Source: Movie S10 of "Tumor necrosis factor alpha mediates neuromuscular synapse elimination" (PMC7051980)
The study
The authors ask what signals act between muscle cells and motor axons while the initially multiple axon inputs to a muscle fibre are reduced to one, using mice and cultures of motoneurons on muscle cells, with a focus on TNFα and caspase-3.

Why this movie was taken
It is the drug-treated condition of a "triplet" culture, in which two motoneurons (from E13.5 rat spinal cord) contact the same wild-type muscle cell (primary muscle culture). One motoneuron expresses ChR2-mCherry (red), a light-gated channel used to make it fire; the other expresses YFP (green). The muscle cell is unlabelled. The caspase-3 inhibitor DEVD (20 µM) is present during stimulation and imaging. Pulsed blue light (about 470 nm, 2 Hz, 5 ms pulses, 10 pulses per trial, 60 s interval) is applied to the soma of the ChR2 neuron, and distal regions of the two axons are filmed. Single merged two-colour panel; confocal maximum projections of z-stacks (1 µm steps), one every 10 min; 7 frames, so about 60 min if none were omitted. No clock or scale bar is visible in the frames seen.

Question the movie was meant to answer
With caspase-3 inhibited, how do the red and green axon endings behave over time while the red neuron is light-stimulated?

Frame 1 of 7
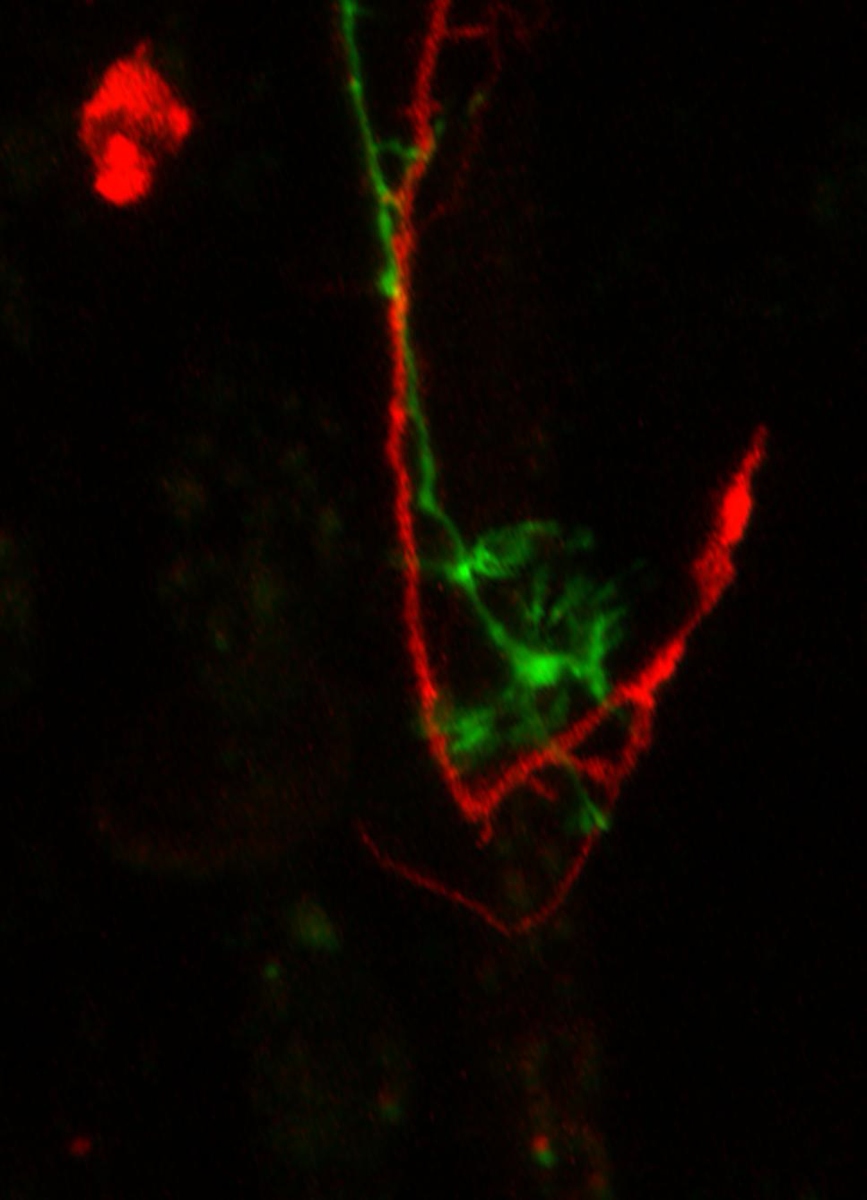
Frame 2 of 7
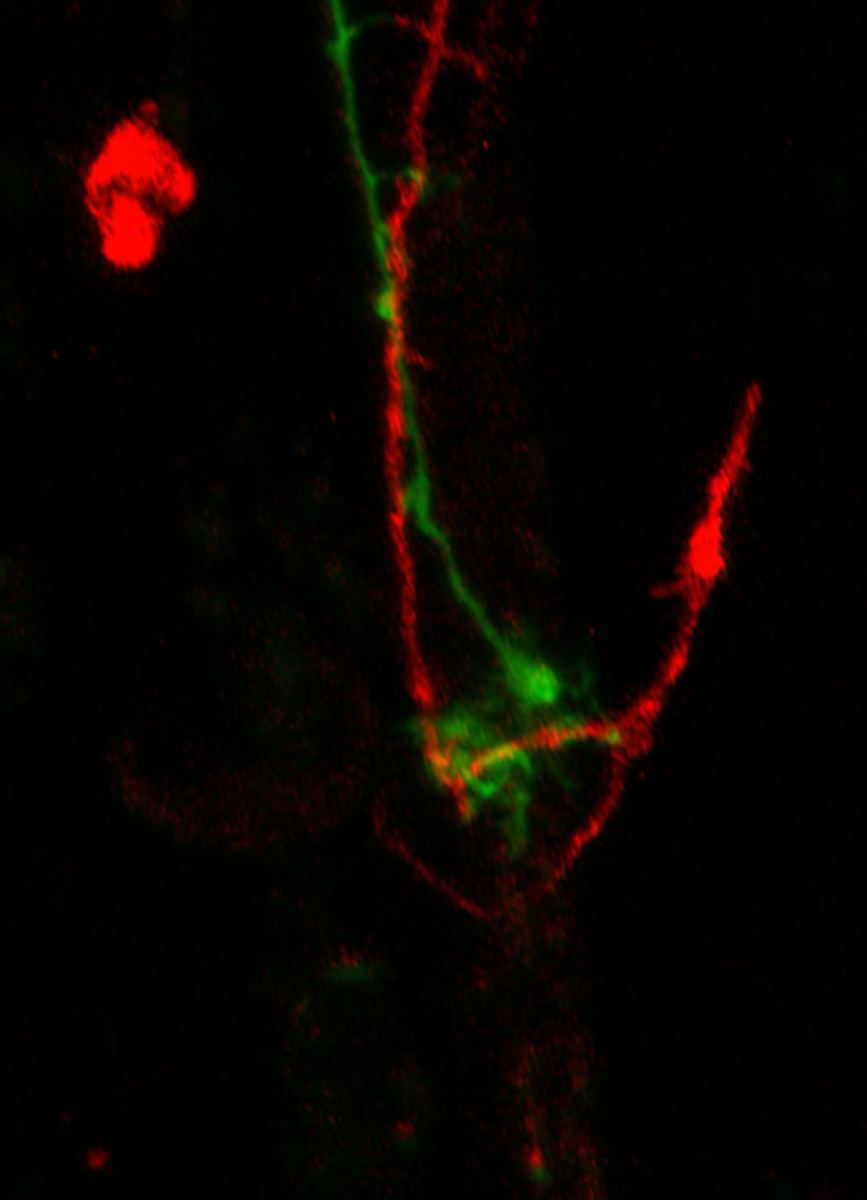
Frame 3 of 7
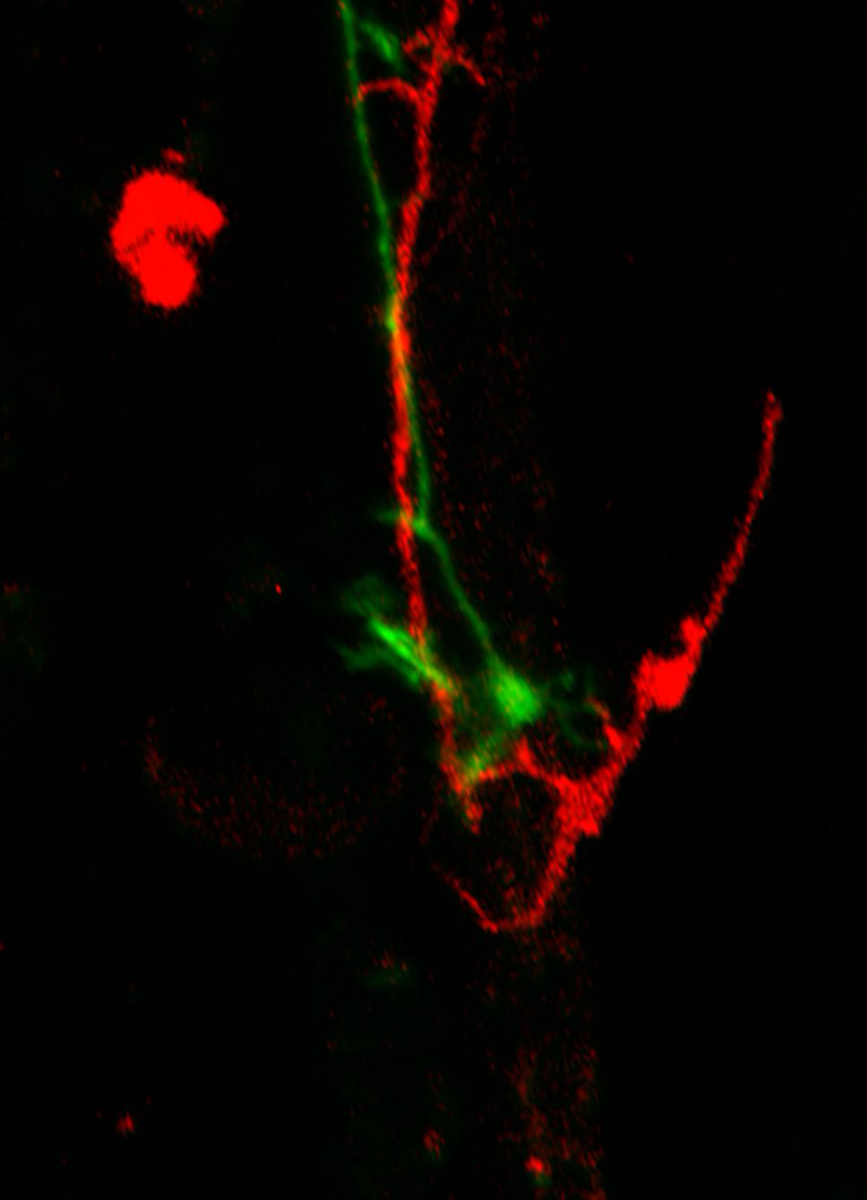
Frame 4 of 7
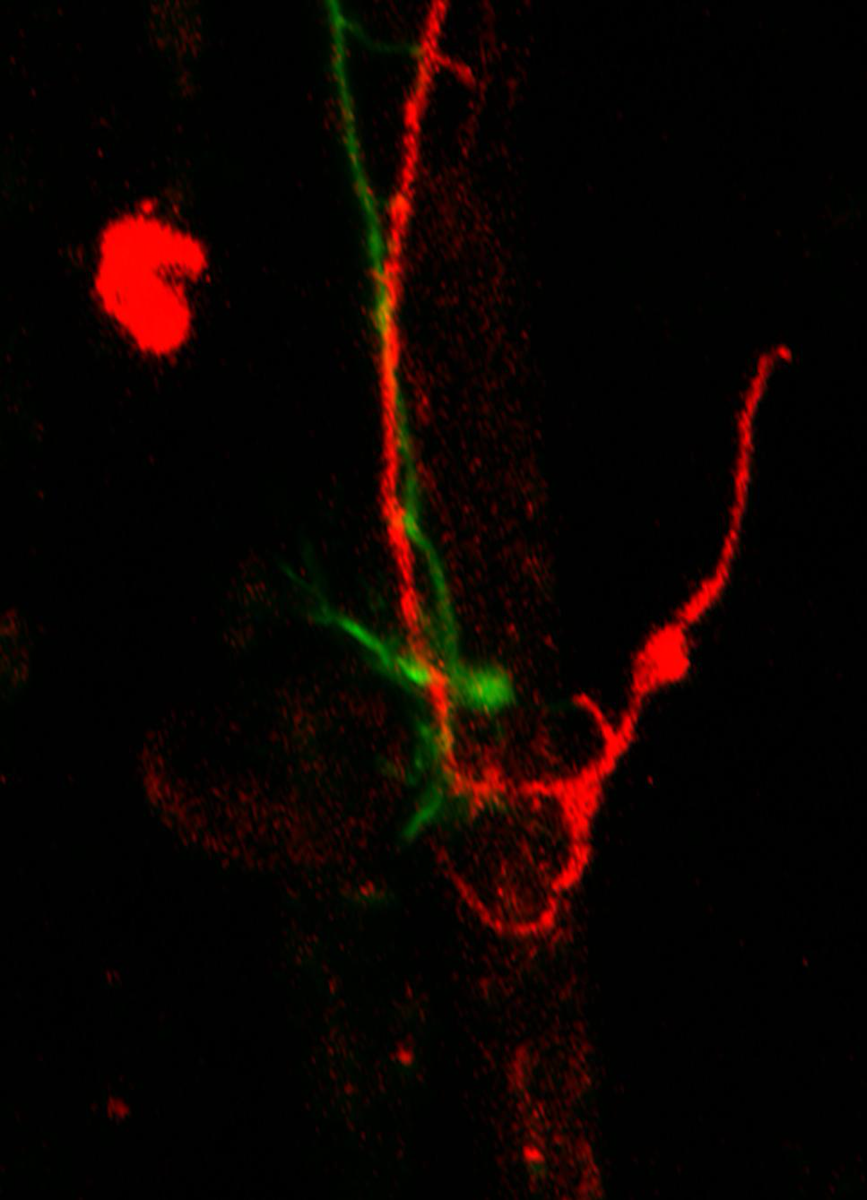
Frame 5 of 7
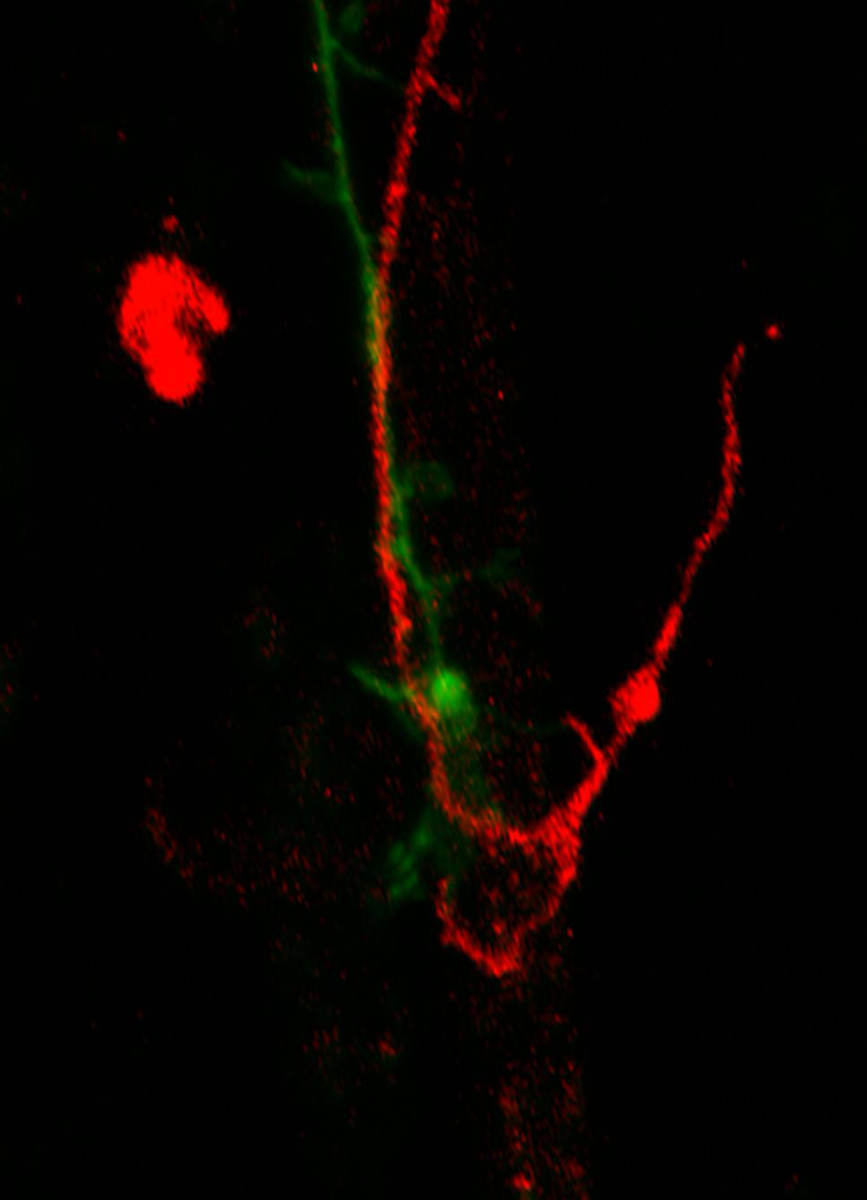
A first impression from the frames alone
A lobed ChR2-mCherry-bright body moves alongside the axons toward their endings and changes shape. Seen: the body shifts distally in every frame. From frames 1 to 4 it covers roughly an eighth of the field height while the ChR2 bend, the lower loop and the faint crescent stay nearly in place, so this is real movement. After frame 4 part of the shift is shared with the whole field, so it slows. It starts as a cap on a rounded lobe, opens a notch facing the axons by frame 4, and tilts by frames 6-7. A tiny spot sits just behind it from about frame 3 onward. None of the notes mention it. Inference: it could be a migrating non-neuronal cell expressing or having engulfed mCherry (macrophage or glia-like), a rounded dying ChR2 cell being pulled or drifting, or a loose fragment. Directed motion with lobe changes and a trailing spot favours a living motile cell, weakly. In muscle, Schwann cells and phagocytes are known to take part in clearing axon material, so a mobile cell in a supposedly two-neuron assay matters. If it expresses ChR2 it may also respond to scattered stimulation light.

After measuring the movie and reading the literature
A bright red body drifts beside the axons
In one movie, a very bright red lump beside two nerve fibres slides about 10 micrometres in an hour; some dim cell material near it moves the same way, so it may be a dead or rounded cell being carried, but the movie cannot show whether it moves by itself.

First, what is missing. Whether this body is alive, has a nucleus, or is attached to anything cannot be tested here: the movie is a two-colour projection and the phase-contrast images that the authors recorded are not supplied. The one test of passive carriage that could be run, step-by-step agreement with its surroundings, came out against a simple version.

What is seen, in one body in one movie: it shifts distally in 6 of 6 intervals, 253 px in all, while the axon beside it shifts 106 px. The net slide is about 10 um in an hour by the Fig. 5d scale bar, mostly in the first 30 minutes. Field drift alone does not explain it.

The first reader took the surroundings as still. They are not. Of three faint left-hand features, granule cluster A moves +170 px and a left-edge cluster +130 px from frame 1 to 6, against +228 px for the body; the crescent ends only +23 px lower, after first rising. Much of the change in outline fits a 28 degree tilt (overlap 0.65 to 0.85), and saturation helps to make the 'notch'. The trailing spot is present from frames 1-2.

These facts suggest a carried object but do not prove it. Downward steps of the body and the three features do not agree (r 0.17, -0.32, -0.77; five steps each). The left-edge cluster hardly moves when the body is fastest. A linear contraction through the three features predicts 320 px at the body, too much. Sideways steps resemble those of granule A (r 0.85), but also partly the axon's (0.65), with only five steps. Granule A was seeded by hand.

I therefore put a rounded or dead ChR2-mCherry cell or remnant, carried by deforming culture cells, at about 50%. A self-moving cell is about 20%, drifting debris 15%, a pulled neuron or fragment 12%. Death, attachment and cause are inference.

None of the 3 other triplet movies opened shows a clear repeat; 2 of 3 contain red bodies. In S9 one moves no further than a nearby disc. An edge-cut object in S8 cannot be judged; S7 has none.

The source paper shows the body, cut off and unmarked, in Fig. 5d, and does not discuss it in the passages read. Debris clearance at fly nerve-muscle junctions (PMC2724735) concerns shed boutons and is not shown here. What is new is small: a measured slide of one unexplained body, and a warning that this field is not rigid.

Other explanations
1. Living motile cell (glia, phagocyte or other mCherry-bearing cell), about 20%. For: it outruns every followed feature, its fastest phase is not matched in time by the left-edge cluster or crescent, and some shape change remains after rotation. Against: no clear protrusion, moving surroundings, much of the change fits a tilt; 0 of 3 other movies repeat it. 
2. Loosely attached debris drifting or moved by flow, about 15%. For: poor step match to the surroundings, rotation. Against: smooth one-directional path for 60 min; other features do not share one flow. 
3. Living rounded ChR2 neuron or fragment pulled by an unseen process, about 12%. For: ChR2-mCherry brightness, trailing spot. Against: no red neurite seen at gain 5. 
4. Stage drift, z tilt or display alone, about 3%. Against: axon and muscle in the same frames move far less. z tilt could add a part and cannot be tested on projections.

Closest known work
Nearest opened: PMC7051980 (source). Same object, visible but not discussed; what is left is only the measurement that it slides and that nearby faint material also moves. 
PMC2724735 (opened at passages): fly NMJs shed presynaptic debris cleared by glia and muscle, with ChR2 stimulation and live imaging. Differs: fly, in vivo, bouton-scale; no shedding or engulfment is seen here. 
PMC4924097 (opened at passages): cultured myotubes delaminate from synthetic substrates. Differs: C2C12, over days, no carried bodies tracked; detachment is not shown here. 
PMC8299349 (not opened, listing only): perisynaptic Schwann cells phagocytose terminal debris in a neuropathy model.

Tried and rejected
My first version claimed shared jitter and a contracting layer as shown; after a check both are withdrawn to possibilities. Tile-wise NCC was reliable only on axons, muscle and body. Tracks of granules B and C, edge L0 and edge L2 were set aside for low NCC, overlap with filopodia or clipping at the edge; some of these (edge L0 +193 px over frames 1-7, granule B +206) would have favoured carriage, so dropping them did not help my reading. Lower-left debris rises 38 px in frames 1-4. Whole-field rotation was rejected by eye: the axon tilts only slightly. Scripts failed in checks. Searches found no direct match.

